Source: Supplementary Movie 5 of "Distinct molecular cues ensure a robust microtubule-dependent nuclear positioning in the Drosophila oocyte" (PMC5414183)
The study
The authors film living Drosophila egg chambers dissected from the ovary and kept in culture. They study how the oocyte nucleus moves from the posterior of the oocyte to its antero-dorsal corner at stages 6 to 7, and use laser cuts, drugs and genetics to test what part microtubules play.

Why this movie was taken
It belongs to a set of short-term laser ablations made to probe the forces on the nucleus. A pulsed ultraviolet laser (355 nm, picosecond pulses) is used to disrupt the microtubule network locally, here between the nucleus and the posterior cortex of the oocyte. Companion recordings target the region between the nucleus and the anterior cortex. Jupiter-GFP (shown in grey) labels microtubules. Single panel, spinning disk confocal. The printed clock runs from 0 to 399 sec over 51 frames, about 8 s apart on average. The orientation, the exact cut site and the moment of the cut are not marked in the first and last frames; no scale bar is visible there. No mutant genotype is mentioned. The main text appears to cite this movie as number 4; the caption and file order say 5.

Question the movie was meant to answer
Does the position of the nucleus change after this cut, and if so, in which direction?

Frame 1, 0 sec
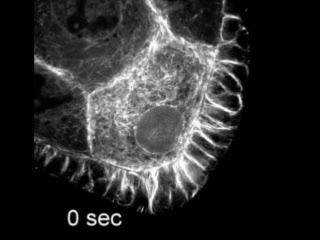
The oocyte is preparing to break its symmetry: its nucleus must travel from the posterior to an anterior corner, where nucleus-associated gurken mRNA will specify the dorsal side. Here the nucleus still lies close to the posterior-lateral cortex, beneath columnar follicle cells, while the larger nurse cells border the oocyte's opposite, anterior face. I infer this orientation from the anatomy, and it fits a nucleus that has not yet migrated.

Jupiter-GFP, a microtubule-associated protein, reveals a dense, tangled microtubule mesh filling the ooplasm, densest along the cortex. Filaments contact the nuclear envelope on several sides, and a narrow band of them fills the space between nucleus and posterior cortex. Follicle cells carry their own microtubules as bundles along their long axes. The nucleus is smooth and slightly oval, somewhat straighter on its cortex-facing side, perhaps because it is pressed there.

Earlier work found that microtubules growing from centrosomes behind the nucleus push it forward; individual centrosomes cannot be identified here. Cutting the posterior network tests the force balance: if those microtubules push, the nucleus should fall back toward the posterior; if they pull or tether, it should move anteriorly. The network shows no unambiguous cut yet, so this frame serves as the positional reference.

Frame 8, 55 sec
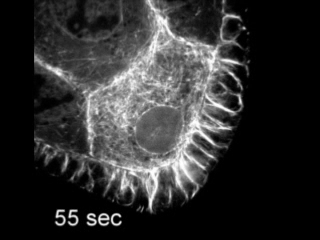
The oocyte is rebuilding its microtubule mesh while its nucleus holds still. Over 55 sec the tangles on the anterior side of the nucleus lose their earlier pattern. Filaments bend, disappear or reappear between successive images, while the follicle-cell bundles stay in place, so drift of the whole egg chamber does not explain the change. Growth and shrinkage of microtubules probably combine with motor-driven sliding or bending; filaments moving in and out of the focal plane could add to it.

The nuclear outline keeps its place relative to the cortex, with its anterior-lateral shoulder slightly more angular, perhaps from uneven local pushing or a small tilt. Forces on the nucleus may be nearly balanced, or the ooplasm may resist motion too strongly for displacement on this timescale; normal migration takes hours.

Microtubules still fill the gap between nucleus and posterior cortex, with no clear cut, so this stillness is not yet evidence about the response to ablation.

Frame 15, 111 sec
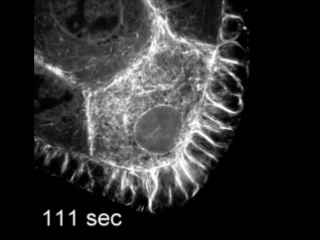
The oocyte's microtubules are gathering into coarser bundles around the nucleus, but the nucleus is not carried along. On its anterior side, scattered filaments align over roughly the first 40 sec into a transverse band that then persists, while the mesh between this band and the nuclear envelope becomes more open. A second, short bundle builds up beside the nucleus, on the side away from the nearby lateral cortex. Because both last through several successive images, they are more than flicker. Motors or crosslinkers probably draw filaments together, though new growth, slow ooplasmic flow or filaments entering the focal plane could also contribute.

The nucleus stays within about a hundredth of its diameter of its earlier position, and its side facing the lateral cortex looks slightly flatter. Remodelling the anterior mesh is therefore not enough to shift it measurably within a minute. Microtubules still bridge the nucleus and posterior cortex, with no lasting gap identifiable as a cut, so the pushing model remains untested here.

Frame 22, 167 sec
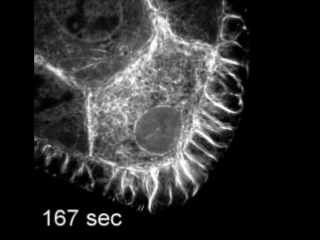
The oocyte takes apart the bundles it had just assembled, and by 167 sec a first trace of the laser cut appears behind its nucleus. The transverse band anterior to the nucleus holds until about 135 sec, breaks into short pieces by 143 to 151 sec, and is a fine, curled mesh by 159 sec. The short bundle beside the nucleus also loosens. Depolymerisation, loss of crosslinking or motor-driven sliding could each do this. From 151 to 159 sec the ooplasm changes about twice as much as in earlier intervals, and nurse cells and follicle cells change more too, so a small refocus or pause probably exaggerates the loss.

At 167 sec a thin line behind the nucleus and along its lateral flank loses about a fifth of its Jupiter-GFP in 8 sec, after staying steady until then. This is probably the start of the cut, with most filaments still in place. The nucleus keeps its place to within about a hundredth of its diameter, so losing the anterior band neither releases nor drags it measurably. The uncut baseline therefore ends at 159 sec.

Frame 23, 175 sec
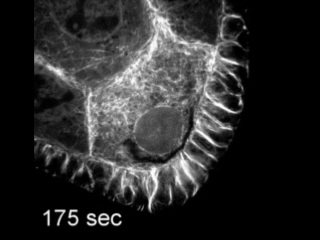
The oocyte has just lost most of the microtubules linking its nucleus to the posterior cortex. Within 8 sec, the faint line of 167 sec becomes an arc almost empty of Jupiter-GFP, running from the flank I called lateral round the posterior side. This abrupt, shaped loss is almost certainly the laser cut, already under way at 167 sec. The arc is darker than the nucleoplasm, and the nucleoplasm itself dims by about a seventh, more on the side facing the cut, so bleaching and lost out-of-focus signal probably add to real severing. Filaments remain on both sides of the arc: a thin layer against the flank of the nucleus, and some along the cortex.

The nuclear envelope stays continuous and the follicle-cell bundles are intact, so the damage looks local. The nucleus shows no measurable shift or change of shape. The lost filaments therefore held no large elastic load that recoils within seconds. Slow pushing against viscous ooplasm remains possible; it would show as gradual backward drift, whereas forward drift would suggest pulling or tethering.

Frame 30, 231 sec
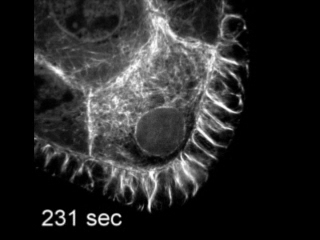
The oocyte is beginning to re-populate the cut zone with microtubules, while its nucleus eases back toward that zone. The arc widens and darkens until 183 to 191 sec, and the thin filament layer against the nuclear flank fades, so the 175 sec frame caught an incomplete cut, though further depolymerisation could contribute. From about 199 to 207 sec fine filaments re-enter from both ends, many along the lateral cortex, but by 231 sec the arc has regained only about a tenth to a fifth of its lost signal. Regrowth and sliding in are both likely, while unbleached Jupiter-GFP binding surviving microtubules could mimic some recovery.

The nucleus starts to shift by 183 to 191 sec and by 231 sec has moved two to three hundredths of its diameter toward the posterior-lateral cortex, several times its pre-cut wander in that direction, while follicle cells do not follow. Its anterior edge retreats as its flattened flank rounds, so it moves as well as changing shape. This gradual backward drift fits release of a pushing load; pulling by the cut filaments gains no support. Anteriorly, a bundle forms between the envelope and the lateral cortex, and might also act on the nucleus.

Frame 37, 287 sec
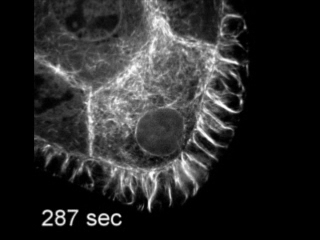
The oocyte continues to refill the cut zone with microtubules, and its nucleus finishes its small backward drift and stops. The stretch behind the nucleus gains a fine, patchy mesh, and thin filaments again span the space between the lateral flank and the cortex. By 287 sec the zone has regained only about a fifth to a third of its lost signal, so the nucleus is still poorly supported from behind. Filaments with visible texture argue for real regrowth or sliding in, beyond diffuse recovery of bleached Jupiter-GFP.

The nucleus moves slightly further toward the posterior-lateral cortex until about 247 sec, reaching about three hundredths of its diameter in total, then holds. It stops while the cut zone is still sparse, so the pushing load may be only partly restored, or the remaining space and mesh may resist further motion.

On the intact anterior side, the curved bundle touching the nuclear envelope lengthens toward the lateral cortex from about 271 sec and meets the envelope at a bright point, while another bundle sharpens near the anterior cortex. Neither visibly moves the nucleus.

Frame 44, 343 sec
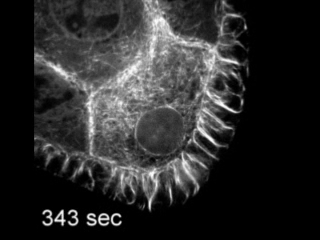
The oocyte keeps adding a fine microtubule mesh to the cut zone, and its nucleus neither falls further back nor clearly recovers ground. The patchy posterior stretch gains filaments through 343 sec and the space beside the lateral flank is now finely textured, yet only about a quarter to a half of the lost signal has returned, least just behind the nucleus. The nucleus keeps its outline and place to within about a hundredth of its diameter, so partial refilling produces no measurable forward push within a minute.

On the uncut anterior side, the curved bundle shortens and fades, but the bright point where it meets the nuclear envelope remains. From about 319 to 335 sec filaments meet there in a V; at 343 sec a bright stretch of envelope is still present. This could be a lasting attachment or filaments crossing, and I cannot call it a centrosome. The surrounding mesh also becomes finer, probably through turnover and sliding, although follicle-cell and nurse-cell outlines change together between 335 and 343 sec, which suggests a small focus change.

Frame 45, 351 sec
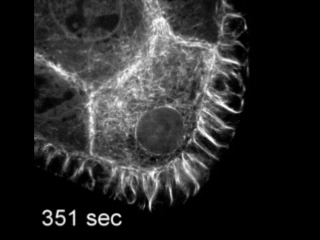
The oocyte keeps turning over its microtubule mesh without changing the position of its nucleus. In these 8 sec the filaments between the nucleus and the neighbouring nurse cell rearrange by about as much as in other 8 sec intervals, probably through growth, shrinkage and sliding. The bundles along the oocyte borders and in the follicle cells keep their overall pattern, but change more than usual, so the small focus change of the last interval is probably continuing.

The strip just behind the nucleus gains no clear density and stays sparser than before the cut, so its refilling is slow or has paused, although one interval cannot separate these. The bright contact on the anterior envelope remains. The nuclear outline stays smooth and in place within measurement error, so there is neither further backward drift nor forward recovery. A darker spot inside the nucleus is clearer than before. A similar spot was visible on and off earlier, for example at 191 and 287 sec, so it is probably a nuclear structure such as the condensed chromatin coming into focus, and is not new.

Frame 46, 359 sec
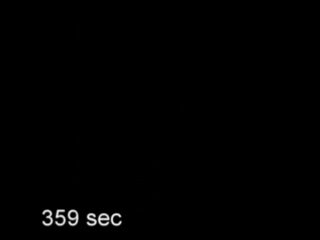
The egg chamber gives no readable signal at 359 sec, so neither the oocyte's microtubules nor its nucleus can be followed over these 8 sec. This is almost certainly a missing exposure or blank image, not a response of the cells. Jupiter-GFP vanishes at once from oocyte, nurse cells and follicle cells, along with the diffuse signal in cytoplasm and nucleoplasm. Microtubule disassembly would release the protein into the cytoplasm and leave a haze, and a laser cut would darken only a local zone, as the arc at 175 sec did.

The last usable reading is therefore 351 sec, about 3 min after the cut began. By then the nucleus lay two to three hundredths of its diameter closer to the posterior-lateral cortex, and the strip behind it was still sparse. That small shift fits a lost pushing load, but does not prove it, and shows no forward pull. Whether the nucleus later drifts or the strip refills cannot be judged unless signal returns.

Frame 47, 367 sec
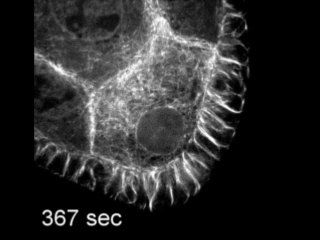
The oocyte comes through the blank exposure with its microtubule network intact. At 367 sec, Jupiter-GFP again marks the cortical bundles, the ooplasmic mesh, the nurse-cell borders and the follicle-cell bundles. A network that had really disassembled is unlikely to rebuild this completely in every cell within 8 sec, so the gap at 359 sec was technical.

The nucleus still lies beside the posterior-lateral cortex, smooth and nearly round, with no measurable forward or backward move across the gap. Behind it and along its lateral flank, the cut zone holds fine filaments among small dark pores, still thinner than the mesh on the anterior side. A second laser exposure during the blank cannot be excluded, but the cut zone has lost no signal and no clean empty arc like that at 175 sec is present. Slow, incomplete regrowth remains the simpler reading.

Short filaments still meet the bright stretch on the anterior nuclear envelope, at about the same place as before the blank, so this contact has lasted more than a minute. More than 3 min after the cut, there is still no sign of forward pulling.

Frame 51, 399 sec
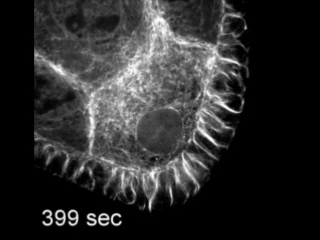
The oocyte keeps rebuilding microtubules around its nucleus, which ends the movie still slightly behind its pre-cut place, with no clear forward pull. Curled filaments thicken in the cut zone beside the lateral flank, while the strip directly behind the nucleus stays patchy. About a third to just over half of the lost signal has returned, so repair is uneven and incomplete almost 4 min after the cut.

The bright contact on the anterior envelope lasts through 399 sec, with filaments reaching from it toward the lateral cortex. The adjoining shoulder and the posterior-lateral flank look straighter again, and the nucleus narrows by a few hundredths of its diameter. Refilled filaments may be pressing there, but nurse-cell filaments sharpen and the oocyte's anterior border spreads into strands, so a small focus change could alter the nuclear outline too.

Overall, the response to the cut was a small, gradual shift toward the posterior-lateral cortex, up to about three hundredths of the nuclear diameter, of which most remains. That exceeds the nucleus's wander before the cut and fits loss of a pushing load, but one cut with early regrowth cannot prove it.

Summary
The oocyte holds its nucleus near the posterior-lateral cortex in a dense, constantly renewed microtubule mesh. Earlier work found that microtubules mainly push the nucleus from behind, and that centrosomes contribute (PMC10814754); no centrosomes could be identified here. From 0 to 159 sec the network is uncut: bundles anterior to the nucleus gather by 111 sec and disperse by 159 sec, while the nucleus barely moves. A faint line of lost Jupiter-GFP at 167 sec probably marks the start of the laser cut; by 175 sec it is a nearly empty arc behind the nucleus and along its lateral flank, with bleaching probably contributing. The arc deepens until 183 to 191 sec. The nucleus then eases back by about three hundredths of its diameter by about 247 sec and stops, and its flattened flank becomes rounder. Filaments re-enter from about 199 to 207 sec, but only a fifth to a third of the lost signal is back by 287 sec and a third to just over half by 399 sec. The blank image at 359 sec is technical. Migration takes about two hours (PMC10814754), so this movie samples only the force balance.

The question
Yes, but only slightly: after the cut the nucleus moves toward the posterior-lateral cortex, and it shows no forward drift beyond its starting place. The uncut baseline up to 159 sec, the cut at 175 sec, and the frames at 231, 247 and 287 sec show this best: the anterior edge retreats and the posterior edge advances while follicle cells do not follow. The shift is several times the pre-cut wander, which stayed under a hundredth of the diameter in that direction, and it builds up over more than a minute. About a quarter of it may have reversed by 343 to 399 sec, although focus also changed. The direction fits loss of a pushing load and gives no support to pulling by the cut filaments. Two cautions remain. In the companion anterior cut, the nuclear outline also steps nearly two hundredths of its diameter toward the posterior, but returns within about 80 sec, so small image or mechanical effects of a cut are not negligible. The nucleus is also known to oscillate before migrating (PMC10814754). Repeated cuts are needed.

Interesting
First, the nuclear flank facing the posterior-lateral cortex is flattened at 0 and 159 sec, rounded from 231 to 351 sec, and looks straighter again at 399 sec as filaments return. Microtubules may indent the envelope, making shape a sensitive force readout. I am moderately confident, because bright filaments partly hide this edge before the cut and focus changes near the end. Repeated cuts with an envelope marker, imaged in three dimensions, would test this.

Second, a thin streak lies over the nuclear area from 0 sec onward and becomes faint after the cut; the nucleoplasm dims from the moment of the cut, more on the cut side. In the companion anterior cut the nucleoplasm dims by about a third too. The streak could be a filament over the nucleus, an envelope groove or an intranuclear structure; the dimming probably reflects bleaching by the laser plus lost out-of-focus filaments. I am unsure of the streak's identity. Optical sections and a bleaching-only laser control would help.

Third, a bundle reaches the anterior envelope soon after the cut, and a bright contact there lasts from about 271 sec to the end. It might be a stable anchoring or nucleation site, perhaps a response to the cut, but chance crossing remains possible, so my confidence is low. Co-imaging centrosomes, growing microtubule ends (EB1) and an envelope marker would distinguish these.

